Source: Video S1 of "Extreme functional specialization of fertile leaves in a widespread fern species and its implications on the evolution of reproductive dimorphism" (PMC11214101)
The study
The authors compare the anatomy and water-transport system of the two leaf types of this fern, fertile (spore-bearing) and sterile (photosynthetic) fronds, including their vulnerability to embolism (air filling of water-conducting cells) during drought.

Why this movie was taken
It illustrates the optical vulnerability method. Wild plants were dug up with rhizomes and roots. On one fertile and one sterile frond of the same plant, ground tissue was peeled from about 5 cm of petiole to expose the vascular bundles, which were mounted together under a stereo microscope (56×), covered with hydrogel and left to dry. No stain or fluorescent marker: colour images. In the method, brief pixel changes between successive frames that follow the bundle or single conducting cells are counted as embolism events. Two strands run across the frame, one above the other; which frond each comes from is not labelled. The methods give one image per minute over 72 h; the movie has no clock or scale bar, and its playback interval is not stated.

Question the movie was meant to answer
Do embolism events appear in the exposed bundles as the plant dries, and when and where in each strand?

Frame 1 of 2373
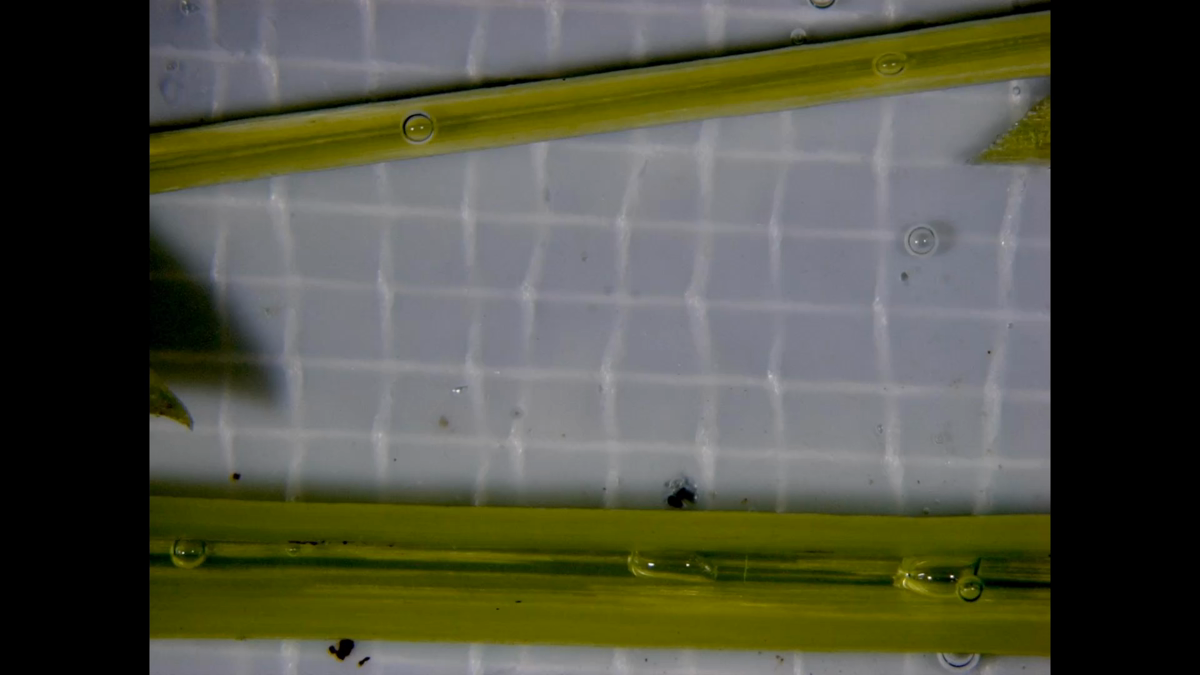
The two strands are petiole vascular bundles from one Onoclea plant, one from a fertile and one from a sterile frond, still attached to rhizome and roots. In ferns, each bundle has a core of xylem made of tracheids, dead, lignified, water-filled cells, surrounded by living phloem and sheath parenchyma. Evaporation from the frond pulls water up through the tracheids under tension, and water crosses between them through pit membranes, whose tiny pores also hold back air. As the plant dries, tension rises until air is drawn through a pit membrane and the water column breaks. The emptied tracheid stops conducting and scatters light differently, so each embolism should appear as a sudden change along the cell's length. The experiment asks when this happens in each frond.

At the start both bundles look hydrated: their tissue is green, smooth-edged and translucent, with no obvious shrinkage. The lengthwise streaks, and the dark line along the middle of the lower strand, probably reflect the xylem and its bordering tissue, or a groove left by peeling. The round and elongated bubbles are most likely air trapped in the hydrogel, since they are far wider than a tracheid, and are not embolisms. One frame cannot exclude tracheids that emptied during excavation or peeling.

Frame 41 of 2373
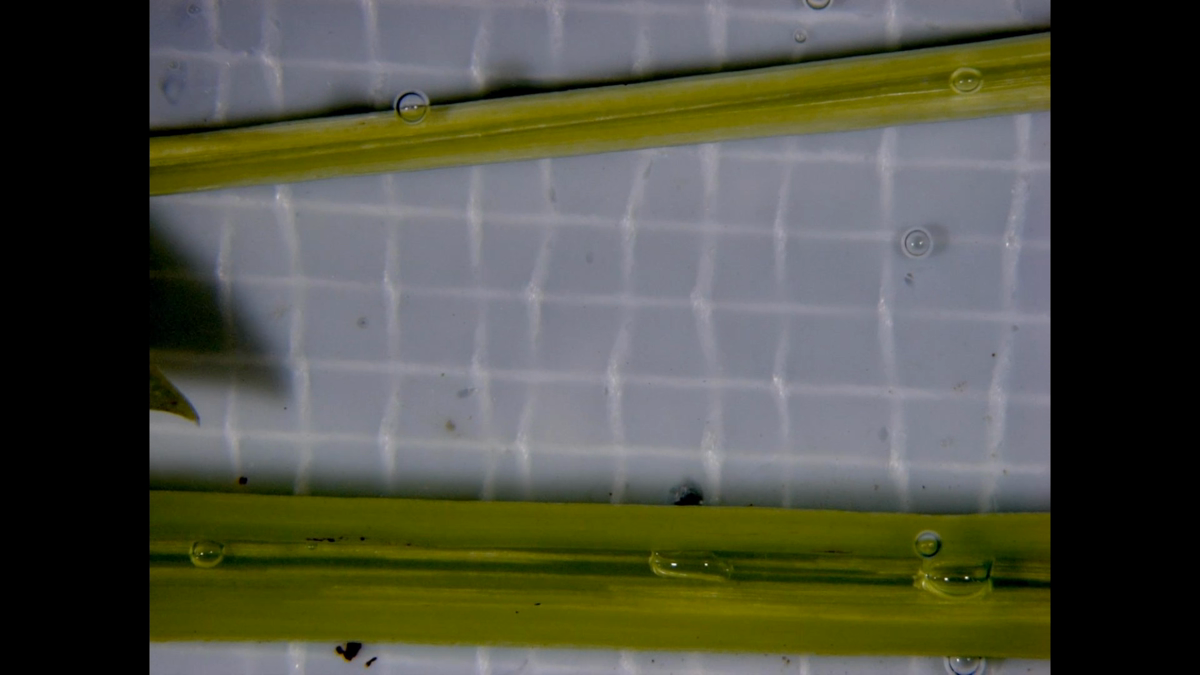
Neither bundle shows a clear embolism yet: no sudden change follows a tracheid or runs along a strand, and both stay green, smooth-edged and about as wide as at the start. The water columns therefore probably still hold, although optical images cannot measure tension or detect tracheids that emptied before recording.

What changes is the bundles' position. The upper one swings toward the lower and seems to slide along its own axis, carrying a bubble and a nearby tissue fragment with it, while the lower bundle slips slightly the same way. Both movements slow over the interval, as expected if freshly mounted strands are settling in the hydrogel. Early water loss or turgor changes in the attached fronds could also tug on them.

The pale streak now clearer along the upper bundle sharpens as the strand shifts, so it more likely reflects a slight roll or changed lighting than air entry.

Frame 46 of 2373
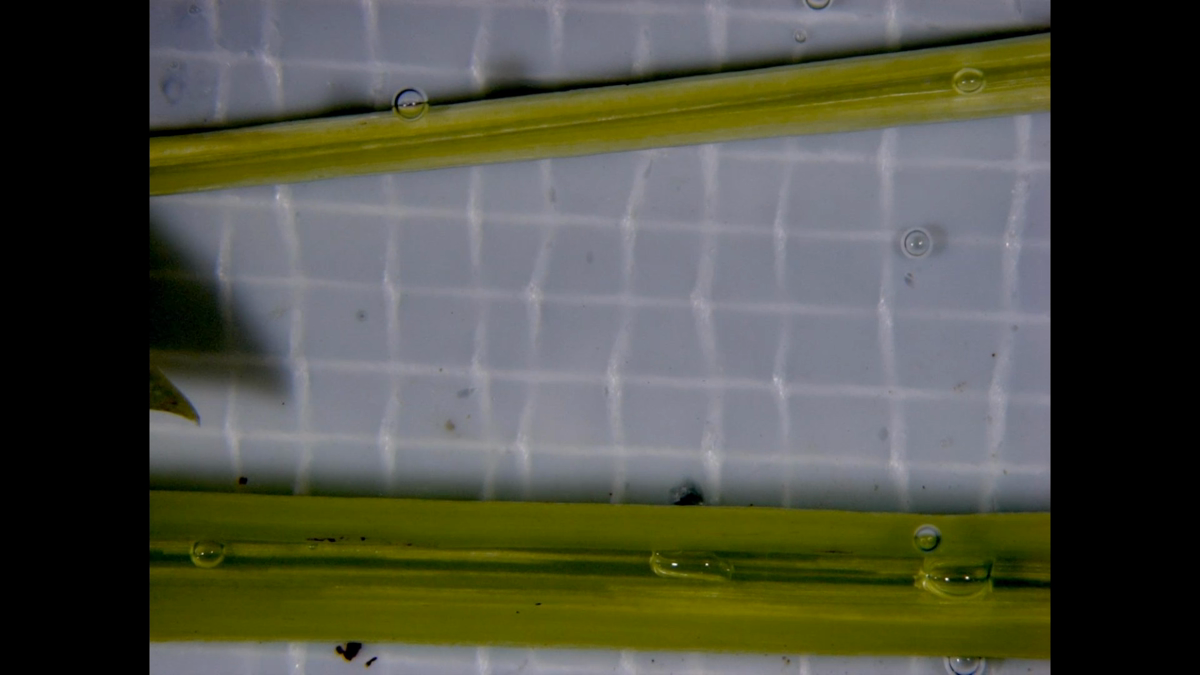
Neither bundle shows an embolism over these five frames: no streak appears or changes along a tracheid, and the pale line in the upper strand keeps its course and brightness. That continuity supports reading it as a tissue edge or surface highlight rather than an air-filled conduit. Both strands also keep their green colour and width, so there is no visible sign yet that the living tissue around the xylem is shrinking. The water columns probably still hold, although tension could be rising unseen.

The bundles have almost stopped moving, which fits the earlier settling having nearly run its course. Two bubbles, one at the edge of the upper bundle and the small one over the lower, still shift slightly while the tissue beside them stays put. This supports their lying in the hydrogel outside the xylem, and it makes bubble movement a poor guide to whether a strand is sliding.

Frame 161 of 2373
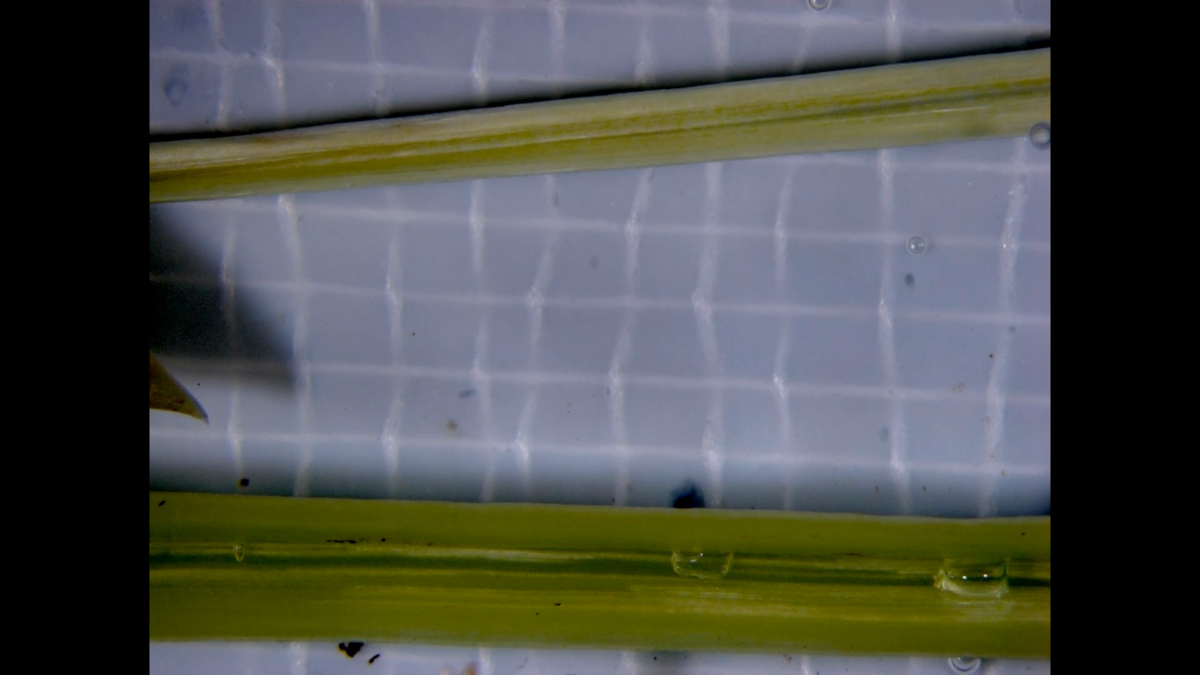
Neither bundle shows an embolism that can be told apart here, but a probable break in the record hides part of the upper strand's drying. Between about frames 45 and 49 everything changes in a single step: the upper strand, which had almost stopped moving, jumps toward the lower one, the lower strand slides along its axis, several bubbles vanish or shrink, and the gel background shifts in tone. Unrecorded time explains this better than one fast event in the plant.

Across that step the upper bundle's margins go from uniform translucent green to pale and opaque, leaving a greener core crossed by sharper streaks, and the pattern then holds almost steady. The paling is broad and runs the visible length, so air entering spaces between parenchyma cells, or cells damaged by peeling, probably scatters the light. A thinner hydrogel film or a roll of the strand could add to it. Because time seems to be missing, the speed of the paling is unknown, and embolisms within the gap cannot be excluded.

The lower bundle stays green with only slightly clearer streaks. Neither bundle then narrows clearly, so strong dehydration of its living tissue is not yet evident.

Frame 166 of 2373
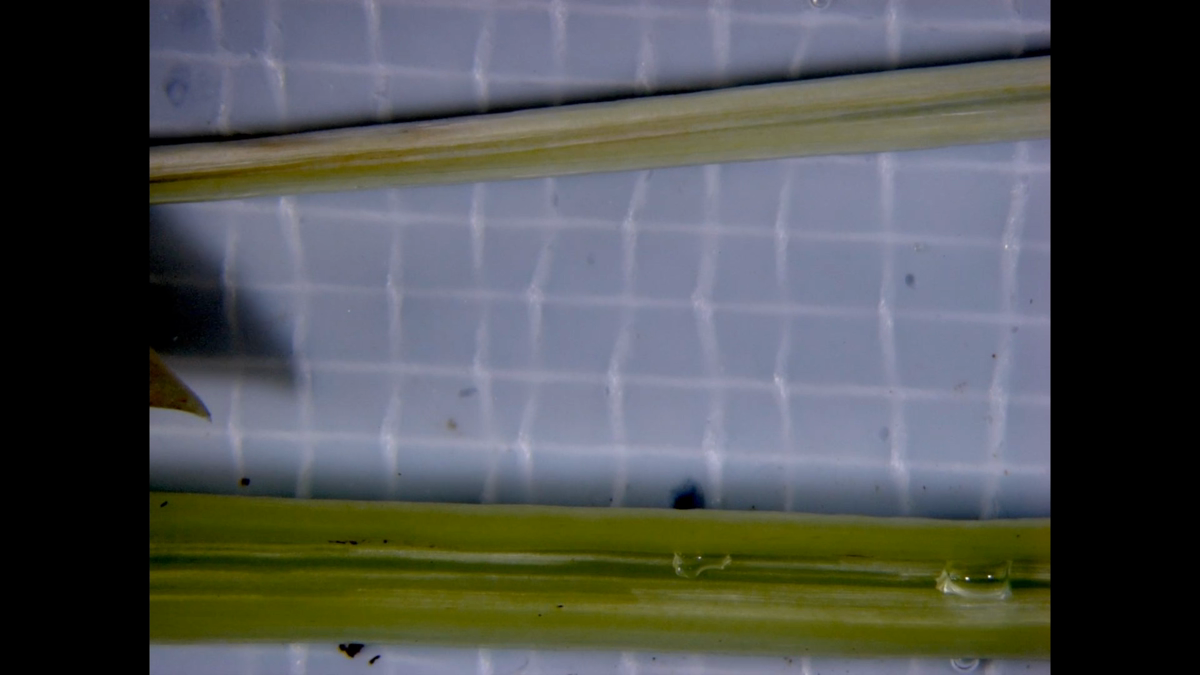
The upper bundle is paler and slightly narrower, but the change probably spans a second break in the record rather than a fast biological event. Everything again alters in one step, between about frames 161 and 165: both strands shift, bubbles vanish or collapse together, and the gel background changes tone. Before and after this step the scene changes only slowly.

Across the probable gap, the paling that had been confined to the upper strand's margins reaches its core: green fades to grey-green, and brownish streaks stand out, mostly toward the narrower end. Its living parenchyma has probably lost water and begun to shrink, and air in intercellular spaces or damaged cells would scatter light this way. The browning may be oxidised phenolics or simply walls showing through as the green fades. Because the core holds the xylem, tracheids may have emptied in the missing time; this step can neither show nor exclude it.

The lower bundle also pales a little across the step but keeps most of its green and nearly all its width, so its tissue probably remains better hydrated or better covered.

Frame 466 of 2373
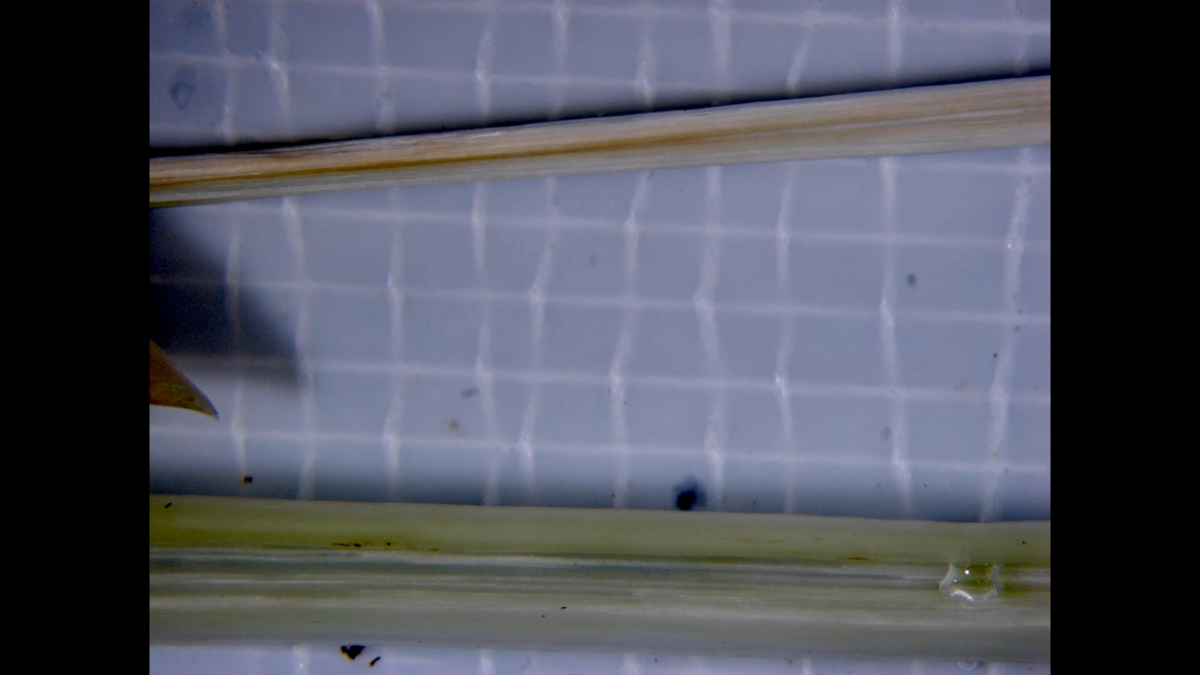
The lower bundle now shows the sudden, lengthwise changes expected of embolism. Narrow bands in its middle and lower half turn paler within about four frames and stay pale, at about frames 193, 233, 281 and 361, and more weakly at 373 and 389. They run along the strand, and its margins do not move with them. The largest, at 361, lightens the dark band along the groove for most of the visible length, including tissue still covered by the bubble; a change inside the bundle therefore fits better than surface liquid draining. Air drawn through pit membranes into one or more files of tracheids is the likeliest cause. Air entering a gap beside the xylem could look similar: in another fern, drying opens air-filled gaps between the stele and its endodermis (PMC8566288).

Between these steps the strand pales gradually without narrowing measurably, so its parenchyma has not visibly collapsed while conduits may already be failing. Its upper flank and the tissue beneath the bubble stay greener.

The upper bundle shows fewer and smaller steps: at 309 and 441 along a dark line toward its wider end, and at 369-385 along its lower flank. Meanwhile it narrows by about a fifth, as expected when soft living cells lose water around stiffer xylem, and its brown streak deepens.

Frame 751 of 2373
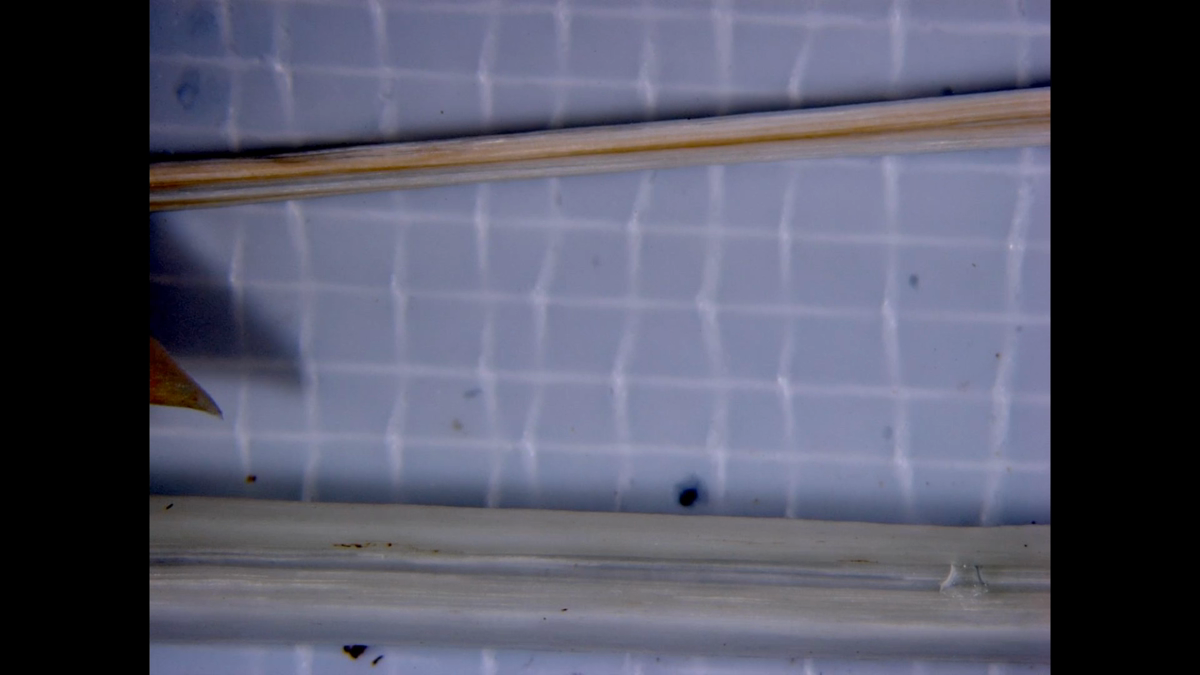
Embolism-like events continue in the lower bundle while its soft tissue greys. Two are the largest yet. At about frame 469 several parallel bands brighten along the half away from the bubble, with slight movement of the tissue beside them; at about 481 a broad band brightens along the whole visible length of the lower flank. Smaller steps follow at about 517, 541, 593, 677 and 689, mostly in the middle of the strand. Each appears within about four frames and lasts, as expected if air fills tracheids and stays there. The band at 481 lies well out on the flank, so air entering sheath tissue, or a gap beside the xylem, is a real alternative.

The remaining green on the upper flank fades steadily rather than in steps. Tissue beneath the bubble greys too, so surface drying alone is not enough: internal air, cell damage or chlorophyll breakdown may contribute. The strand's width changes by no more than 1-2%, so these events come before any obvious collapse of its parenchyma.

The upper bundle narrows by almost a fifth at its wider end and by about a tenth at its narrower end, and its lower flank folds into sharper ridges, as expected when soft tissue shrinks around lignified xylem. No discrete event stands out there.

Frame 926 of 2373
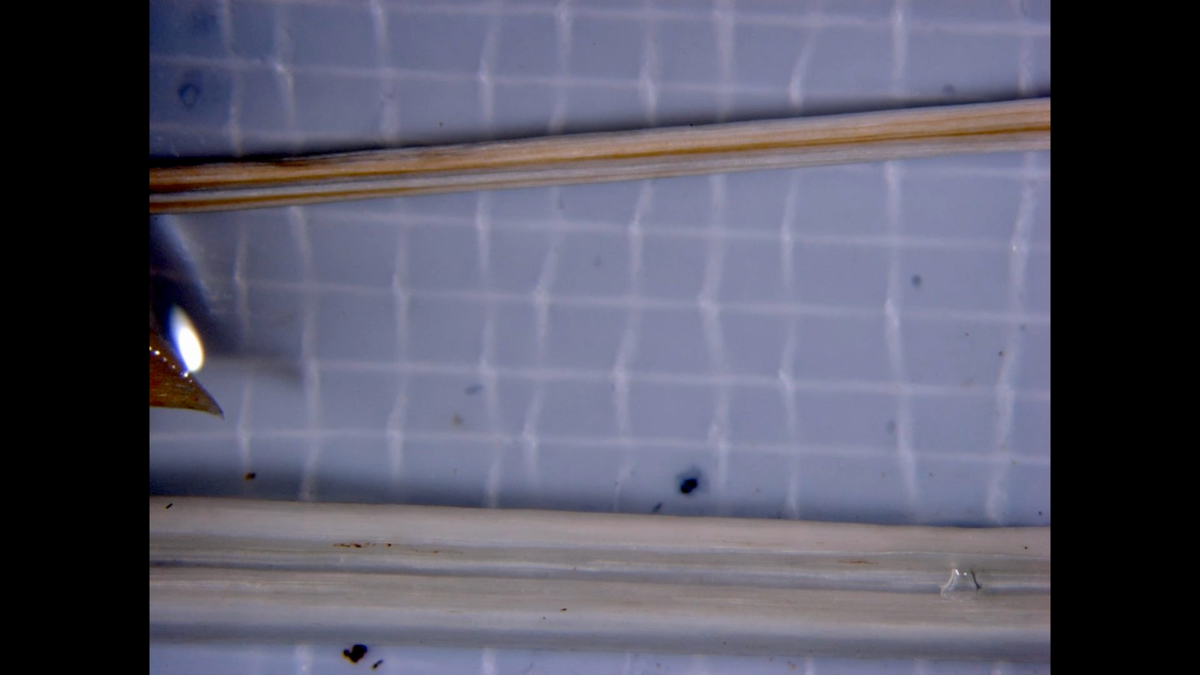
The lower bundle keeps producing sudden, lasting lengthwise changes, now spread over more of its width. A band on its lower flank brightens at about frame 769; others follow at about 821, 841, 857-861, 869-877 and 909-917, in the upper flank and along the groove. The bluish-dark bands in the groove soften partly through these steps, as expected if water-filled conduits that transmitted light become air-filled and scatter it. Air entering spaces among sheath cells remains possible, especially for the flank bands.

Between the steps, the last grey-green tint fades to cream. The strand narrows by only about 1-3%, so air appears to be entering it while its soft cells still hold most of their volume.

The upper bundle loses about another tenth of its width at the wider end, mostly before frame 841 and mainly as its upper margin draws inward; parenchyma and phloem have probably shrunk around the xylem. At about 881-889 the whole strand then dips a little as the gel surface beside the tissue fragment changes. Both its margins and its streaks move together, so this is mechanical displacement and not embolism.

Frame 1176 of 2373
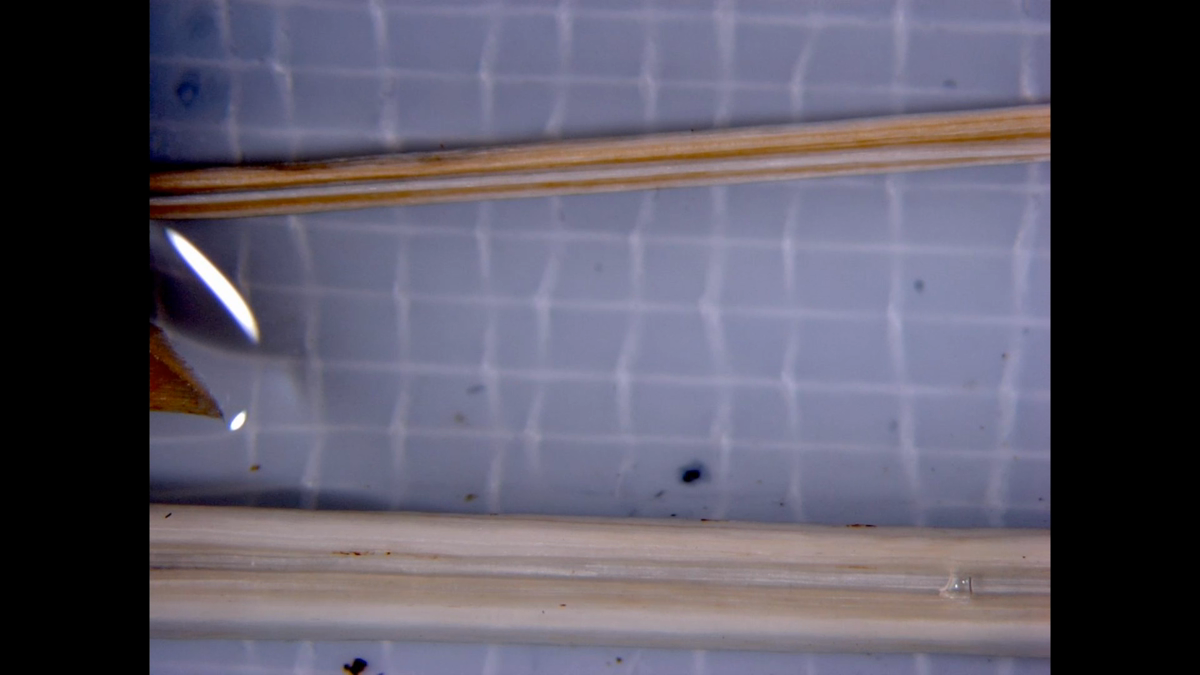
The lower bundle's embolism-like events are dwindling just as it begins to lose volume. Lengthwise steps at about frames 953, 997 and 1021 are followed only by fainter ones at about 1069, 1121 and 1149. If they mark tracheids emptying, most conduits visible from this side may already be air-filled; alternatively, the paler, more opaque tissue now hides later events.

The strand narrows by about 7-9% as both margins draw inward, so its parenchyma and phloem are probably starting to collapse around the stiffer xylem, later than in the upper strand. Its remaining grey turns to cream, as expected if air replaces water in the tissue, though lighting may contribute. Fine silvery lines in the groove stay visible.

The upper strand stops narrowing, and in places looks slightly wider as its lower flank comes into view: a pale stripe and a brown line there become sharper and visible farther along. That suggests a slight roll, so its visible width is no longer a good guide to water loss. It shows no discrete event. The strongest brightness change is on the gel surface, outside the xylem.

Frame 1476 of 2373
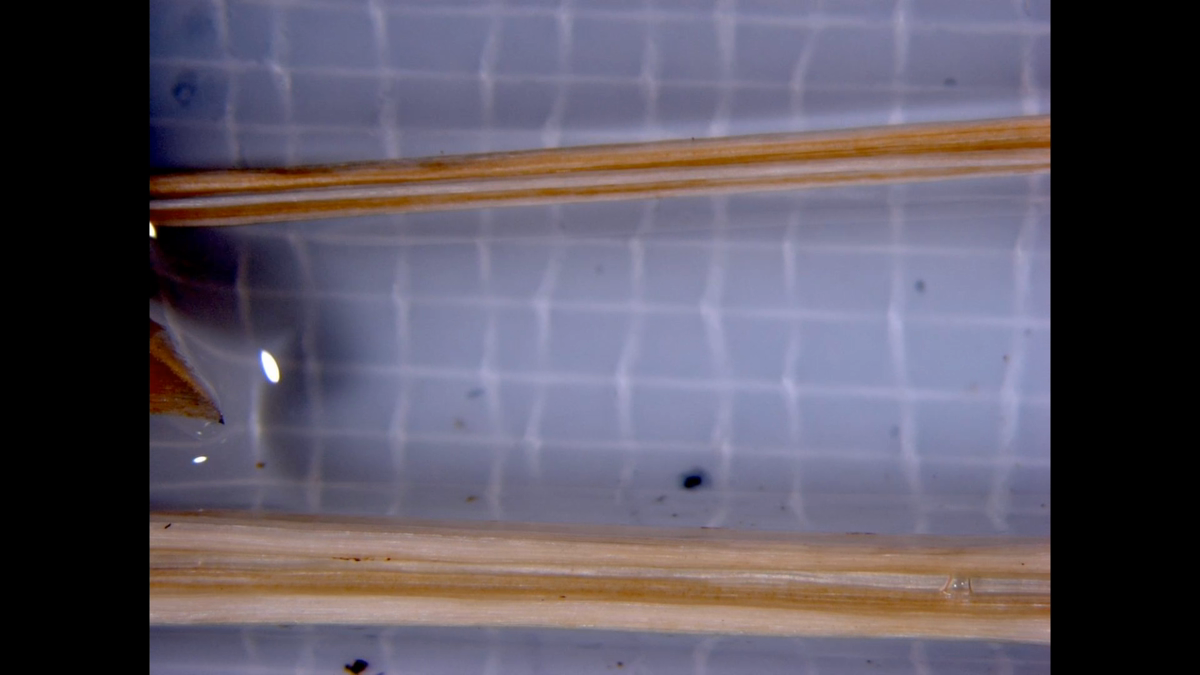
The lower bundle is now collapsing. Its width holds until about frame 1300, then falls by about 16-19%, fastest just after 1413, with most of the inward movement at its lower margin. Its living parenchyma and phloem are probably losing volume around the stiffer xylem, following the sequence the upper strand went through earlier.

Amber-brown bands deepen progressively beside its groove and along its flanks, especially in the second half. Phenolics may be oxidising in dying cells, or shrinking tissue may be exposing darker walls beneath.

Several abrupt changes occur, but none has a clean embolism signature. At 1193-1213 brightening hugs the lower margin, where the drying gel could cause it. At 1273 and 1341 marks across the strand shift together. At 1413-1421 the lower flank turns opaque in one broad band while the margin pulls inward, probably flank tissue drying or lifting from the core. Tracheids that empty now could be hidden by such movements.

The upper bundle shifts toward the lower without narrowing further, including a small jump near 1281, and slightly more of its lower flank shows. That suggests a slight roll, with tugging from drying gel or petiole, in tissue already largely contracted.

